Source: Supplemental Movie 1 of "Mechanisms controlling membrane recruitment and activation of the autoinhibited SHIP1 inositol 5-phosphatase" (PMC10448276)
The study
The authors use single-molecule TIRF microscopy, on artificial supported lipid bilayers and in neutrophil-like cells, to ask how SHIP1 is recruited to membranes and how its activity is controlled. They compare it with a panel of well-established lipid-binding domains.

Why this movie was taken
It shows one of those reference proteins, not SHIP1. There are no cells. The purified PH domain of human PLCδ, known to bind the lipid PI(4,5)P2, is labelled with the dye Alexa Fluor 488 and added in solution (250 pM for the low-density images in the related figure) over a glass-supported bilayer of 98% DOPC and 2% PI(4,5)P2. TIRF illuminates only a thin layer at the membrane, so bright spots report labelled protein at or very near the bilayer. Single greyscale panel, one frame every 8 ms (125 per second), played at 20 frames per second; the printed clock runs from 0 to 3184 ms. Some frames in the file are repeats. Scale bar 2 µm.

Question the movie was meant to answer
How do individual molecules of this domain behave at the membrane, and how long does each one stay there?

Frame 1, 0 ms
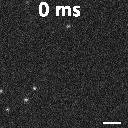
The PLCδ PH domain shuttles between solution and a fluid bilayer in which about one lipid in fifty is PI(4,5)P2. Structural work shows that a basic pocket in the domain grips the phosphorylated inositol headgroup of a single PI(4,5)P2. The hold is non-covalent, so each molecule should land, drift sideways with its lipid and let go. In cells this reversible binding helps bring PLCδ to its substrate at the plasma membrane. With no cell, enzyme activity or partner protein here, the movie probes only the domain's own lipid binding: how fast it moves and how long it stays.

At this moment the membrane is nearly empty of protein. Four distinct spots lie in one corner region and a dimmer one sits far from them, in a field roughly 14 µm across. Each is probably one bound domain, since a free one would cross the thin illuminated layer in far less than 8 ms and leave only blur. PI(4,5)P2 should outnumber these molecules by millions, so picomolar protein, rather than lack of lipid, keeps binding sparse. The cluster of four may be chance. One frame cannot separate mobile from stuck molecules, or show when any of them arrived.

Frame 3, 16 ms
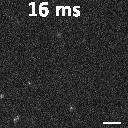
The PH domains are exchanging rapidly between solution and membrane, while those still bound drift sideways. Within 8 ms, two of the first five molecules are gone: the lone one and one of the group of four. Another of the four dims and is lost by 16 ms. Over the same 8 ms three new domains appear: one to the side of the group, still there at 16 ms and about 0.2 µm away; a bright one at the nearest edge of the field, which landed or drifted in; and one far off that is gone by 16 ms. The molecule at the field's other edge lasts all 16 ms, shifting nearly 0.6 µm in two steps. Steps of this size fit a domain carried by its lipid, since lipids in fluid supported bilayers diffuse at a few µm²/s, or about 0.3 µm per 8 ms.

Another of the original group seems to stay put, then jump 0.8 µm, and a smeared spot at 16 ms lies about 0.85 µm from the bright edge arrival. Each could be one molecule leaving as another lands, or one that let go and rebound nearby. The smear is either one domain moving during the exposure or two neighbours. Losses probably reflect unbinding, but bleaching cannot be excluded. With arrivals roughly replacing losses, binding looks near balance, and the breakup of the cluster supports chance.

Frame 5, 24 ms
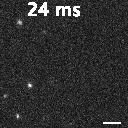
The PH domains keep trading places between solution and bilayer, and those that remain still move at lipid-like speed. The domain lying to the side of the group is lost, while a new one lands far away, on membrane with no clear spot 8 ms earlier. Its broad, uneven image probably means it wandered while being recorded.

Three molecules can be matched to earlier neighbours by steps of 0.25–0.4 µm, as expected if each rides on its PI(4,5)P2. The one at the field's edge has now held on for about 24 ms, so stays already differ widely, as random release would give. The smeared spot has become compact, which favours one moving domain, though one of a pair may have left. Another brightens, perhaps because it landed partway through the last exposure; a second overlapping domain is possible.

Two faint signals, 1.6 µm apart in successive frames, are too distant for one lipid-bound step. They may be separate, very brief encounters, or one domain that let go, crossed a little solution and touched down again.

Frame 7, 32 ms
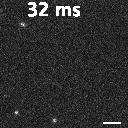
The PH domains keep turning over, and brightness does not predict how long one stays. The brightest molecule disappears completely within 8 ms. If that signal had been two overlapping domains, both would have had to go almost together, so a single domain releasing its PI(4,5)P2, or bleaching, is the simpler reading. The molecule at the field's edge falls to a barely detectable trace, perhaps because it let go early in this exposure.

A new domain appears well away from the others. Its nearest earlier signal, a faint flicker about 1.2 µm off, is too far for a lipid-like step, so it came through solution, either as a fresh arrival or as the same domain rebinding after letting go.

Two domains stay bound and each moves about 0.4 µm, again matching lipid diffusion. One is the recent broad arrival, which has now held on into a second frame. Its image has two peaks only about 0.25 µm apart, near the optical limit, so it is probably one moving molecule, though a close pair remains possible.

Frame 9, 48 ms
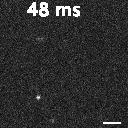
The PH domains keep exchanging with solution, and by 48 ms fewer are bound. The two-peaked molecule disappears whole within 8 ms, which favours one moving domain over a pair, since both of a pair would have had to go together. Over the same 8 ms, two domains land: one in the interior, and one at the field's edge that is gone 8 ms later, by release, bleaching or drifting out of view. The nearest lost molecule was about 2.6 µm from the edge arrival, too far for a lipid-bound step.

The other two established domains hold on to 40 ms. Then one is lost and the other fades, perhaps by letting go partway through the exposure. The interior arrival persists. A faint smear elsewhere is probably a brief or fast-moving visitor.

The steps that can be matched here are only about 0.1–0.2 µm, shorter than before, but random diffusion at a few µm²/s includes many such short steps.

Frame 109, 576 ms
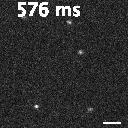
The PH domains are still landing and leaving about half a second on, and the number bound swings widely around a few. Seven spots are in view near 272 ms, the membrane is bare from 464 to 488 ms, and it then fills again, as expected when few molecules bind and each soon lets go. Four clear molecules and one faint one are bound now. Roughly fifteen new domains appear in this patch every 100 ms, so solution keeps supplying it.

The bright molecule about 1 µm from the earlier interior one is a different domain: its site was empty at 544 ms, and it arrived by 552 ms. It has since moved only 0.1–0.2 µm per 8 ms, through a run of short random steps or perhaps a membrane defect. One neighbour stayed at least 32 ms before vanishing, while another appeared in one frame only, so stays again vary widely. A signal 1.4 µm from a domain just lost is too far for a lipid-bound step; it is a new arrival, or the lost domain touching down again.

Most matched steps near 576 ms are 0.1–0.3 µm, which fits a domain riding on its lipid.

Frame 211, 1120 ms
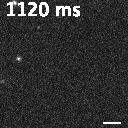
The PH domains are still exchanging with solution at more than a second, but they arrive less often: about 8 new ones per 100 ms in this interval, against about 15 before. Bound spots are no dimmer, so this is probably fewer visible domains reaching the membrane rather than lost focus or light.

One bright molecule behaves unlike the rest. From 616 to 712 ms it stays on one spot, with apparent steps of only about 0.04 µm, then vanishes within one frame. It is probably one domain stuck to a bilayer defect or exposed glass, which released or bleached. A dim signal from 1096 ms also shifts less than 0.1 µm over 24 ms, and other dim ones hold still near 768–800 and 888–912 ms at one shared site. These stays should not be read as ordinary PI(4,5)P2 binding.

At 1120 ms two clear and two faint signals are present, one clear one partly hidden by the clock. The bright domain landed on membrane that was empty at 1080 ms and has stayed at least 32 ms. Its successive steps are about 0.3, 0.4, 0.1 and 0.1 µm, averaging roughly 2 µm²/s, so one freely diffusing molecule covers most of the range seen. Another domain is seen in only two frames, moving about 0.35 µm between them.

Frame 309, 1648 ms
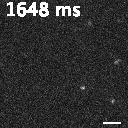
The PH domains are still landing and leaving at about 1.6 s, at about the same rate as in the previous half second, roughly 8 arrivals per 100 ms. Three clear molecules and one faint one are bound now. Stays remain mixed. One chain of short steps runs from 1304 to 1392 ms, so a mobile domain may hold on for nearly 90 ms. In contrast, one domain lands at 1608 ms and is gone 8 ms later. Another lands by 1640 ms and is still bound, having moved about 0.2 µm, and two more clear arrivals are seen only now.

Two possible tracks contain jumps of 0.7–0.8 µm in 8 ms, among shorter steps. A domain riding its lipid at about 2 µm²/s would step that far less than once in a thousand times. Replacement by a newcomer is also unlikely, since on membrane this empty a new domain would land that close only about once in a hundred arrivals. A domain that lets go and rebinds nearby would explain such jumps; a brief spell in a faster, looser state would too.

The dim, nearly immobile signal from 1120 ms has gone, so whatever held it was not permanent, or its dye bleached.

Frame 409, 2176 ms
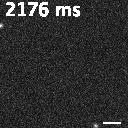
The PH domains have become much scarcer: in about half of the frames since 1648 ms no clear molecule is bound, and arrivals have dropped to about 4 per 100 ms, half the earlier rate. From 2136 to 2160 ms the patch is bare, then domains begin to reappear. Every domain bound at 1648 ms has gone, so none was permanently held in this field, as expected for a reversible grip on PI(4,5)P2. The empty membrane also confirms that unbound domains give no distinct spots at this protein concentration.

A faint domain appears at 2168 ms and is gone 8 ms later, probably after a very brief encounter. Two bright molecules are present at 2176 ms, but the nearer is about 2.8 µm from it, too far for one lipid-bound step. Both lie within about 0.3 µm of the field's edge, so each may have landed from solution or drifted in already bound.

Any single gap can arise by chance with so few molecules, but a sustained fall in arrivals, while the domains that do bind shine as brightly as before, points to less fluorescent protein reaching the membrane. Bleaching near the surface or protein sticking elsewhere could cause that; nothing here tells them apart.

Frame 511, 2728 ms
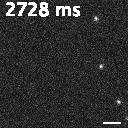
The PH domains again go from absent to several bound within a few tens of milliseconds, as expected when few molecules bind and let go quickly. Arrivals since 2176 ms remain sparse, about 5 per 100 ms, and the patch stays almost bare from 2408 to 2512 ms, a longer near-empty spell than any before. Yet some domains stay long: two near 2300–2370 ms each hold on for about 80 ms, one pausing with steps below 0.1 µm after moving freely. So fewer are bound because fewer arrive, rather than because each lets go sooner.

Just before 2728 ms no clear molecule is present from 2688 to 2696 ms. A faint one peaks at 2704 ms, then clear domains appear one by one at 2712, 2720 and 2728 ms. A fainter signal at the field's edge may have landed or drifted in. The first arrival is still bound after at least 16 ms, having taken steps of about 0.3 and 0.15 µm; the second moved about 0.2 µm, within the earlier diffusion range. Binding therefore continues, but one such burst does not undo the lower arrival rate.

The second landed only about 0.4 µm from a faint signal last seen at 2680 ms. It is probably a new domain, but a bound one whose dye blinked could look the same and make one stay appear as two shorter ones.

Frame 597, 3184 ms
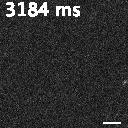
The PH domains have turned over completely since 2728 ms: none of the three bright molecules bound then remains at its site. More were bound through most of this interval than in the one before, about two per frame, although arrivals stayed low at 5–6 per 100 ms. Several mobile domains held on for about 70–90 ms, so these few stays raised the number bound. From 3144 ms the interior is almost bare, apart from brief faint signals.

One domain probably holds on for about 80 ms along the field's edge. It can be followed from 3104 ms, at first with steps of 0.3 µm or less. From 3144 ms its steps are about 0.4, 0.55, 0.2, less than 0.1 and 0.2 µm, averaging roughly 3 µm²/s, as expected within such a small sample if PI(4,5)P2 carries it through the fluid bilayer. The edge cuts off part of its image, and a replacement could mimic one stay. Its fading at 3168–3176 ms is probably partial exit rather than release.

Stays range from one 8 ms frame to many tens of milliseconds, which suggests a weak, quickly reversible hold; bleaching and edge losses would shorten the apparent stays.

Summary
The PLCδ PH domain exchanges reversibly between solution and a fluid bilayer. From other work, it binds PI(4,5)P2 specifically and with high affinity (PMC10296670), so a bound domain should drift with its lipid. At 0 ms five molecules are bound, and by 32 ms most signals have been lost or replaced. The bilayer never fills with protein, as expected when picomolar domain meets abundant lipid and lets go quickly. Short steps fit lipid-like diffusion of about 2 µm²/s.

Binding thins out during the movie. New domains appear at about 15 per 100 ms up to 576 ms, about 8 up to 1648 ms and 4–6 afterwards. The membrane is briefly bare even early (464–488 ms), but between 1648 and 2728 ms nearly half of the frames show no clear molecule. More are bound again after 2728 ms, through several long stays rather than more arrivals. Single spots stay as bright as before, so less visible protein probably reaches the membrane; bleaching and sticking to surfaces are both possible causes.

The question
The movie answers it partly. Individual domains land, wander sideways at lipid-like speed and disappear. Among about 200 tracks kept away from the field's edges, about 40% last a single 8 ms frame, and survival falls with an apparent time of about 20 ms. The longest mobile stays are about 80–90 ms (for example 1304–1392, 2296–2368 and 2936–3016 ms). Bleaching, blinking, edge losses and the frame time blur this value. Replacement can lengthen an apparent stay, and rebinding nearby can split one into several. A true lifetime needs more tracks and a bleaching control.

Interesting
First, domains may hop. A loss is followed 8 ms later by an arrival 0.6–2 µm away 145 times, against about 27 expected by chance, and diffusion at 2 µm²/s should almost never step so far. The signals at these jumps are somewhat dimmer, as if part of the exposure were spent off the membrane. Hops through solution are known for C2 domains, and have been reported for PH domains (PMC4671060). Confidence is moderate that many jumps are one molecule, and lower that they are hops rather than a fast, loosely bound state. Faster imaging, lower protein concentration and solution flow would test it.

Second, one mobile state near 2 µm²/s explains most short steps, but under a tenth are almost immobile, and one molecule near 2330–2368 ms seems to pause after moving. A second state with extra membrane contacts is possible, though defects would look alike. Comparing step sizes with a labelled lipid and with mutants in membrane-contacting loops would help.

Third, a bright molecule sits still for about 100 ms (616–712 ms), and several dim signals also barely move, one site being occupied twice (768–800 and 888–912 ms). They are probably held at defects or exposed glass, or are impurities. Confidence is moderate that this is not ordinary binding. A bilayer without PI(4,5)P2, a pocket mutant or soluble IP3, which competes for this domain (PMC10296670), should leave such signals if so.

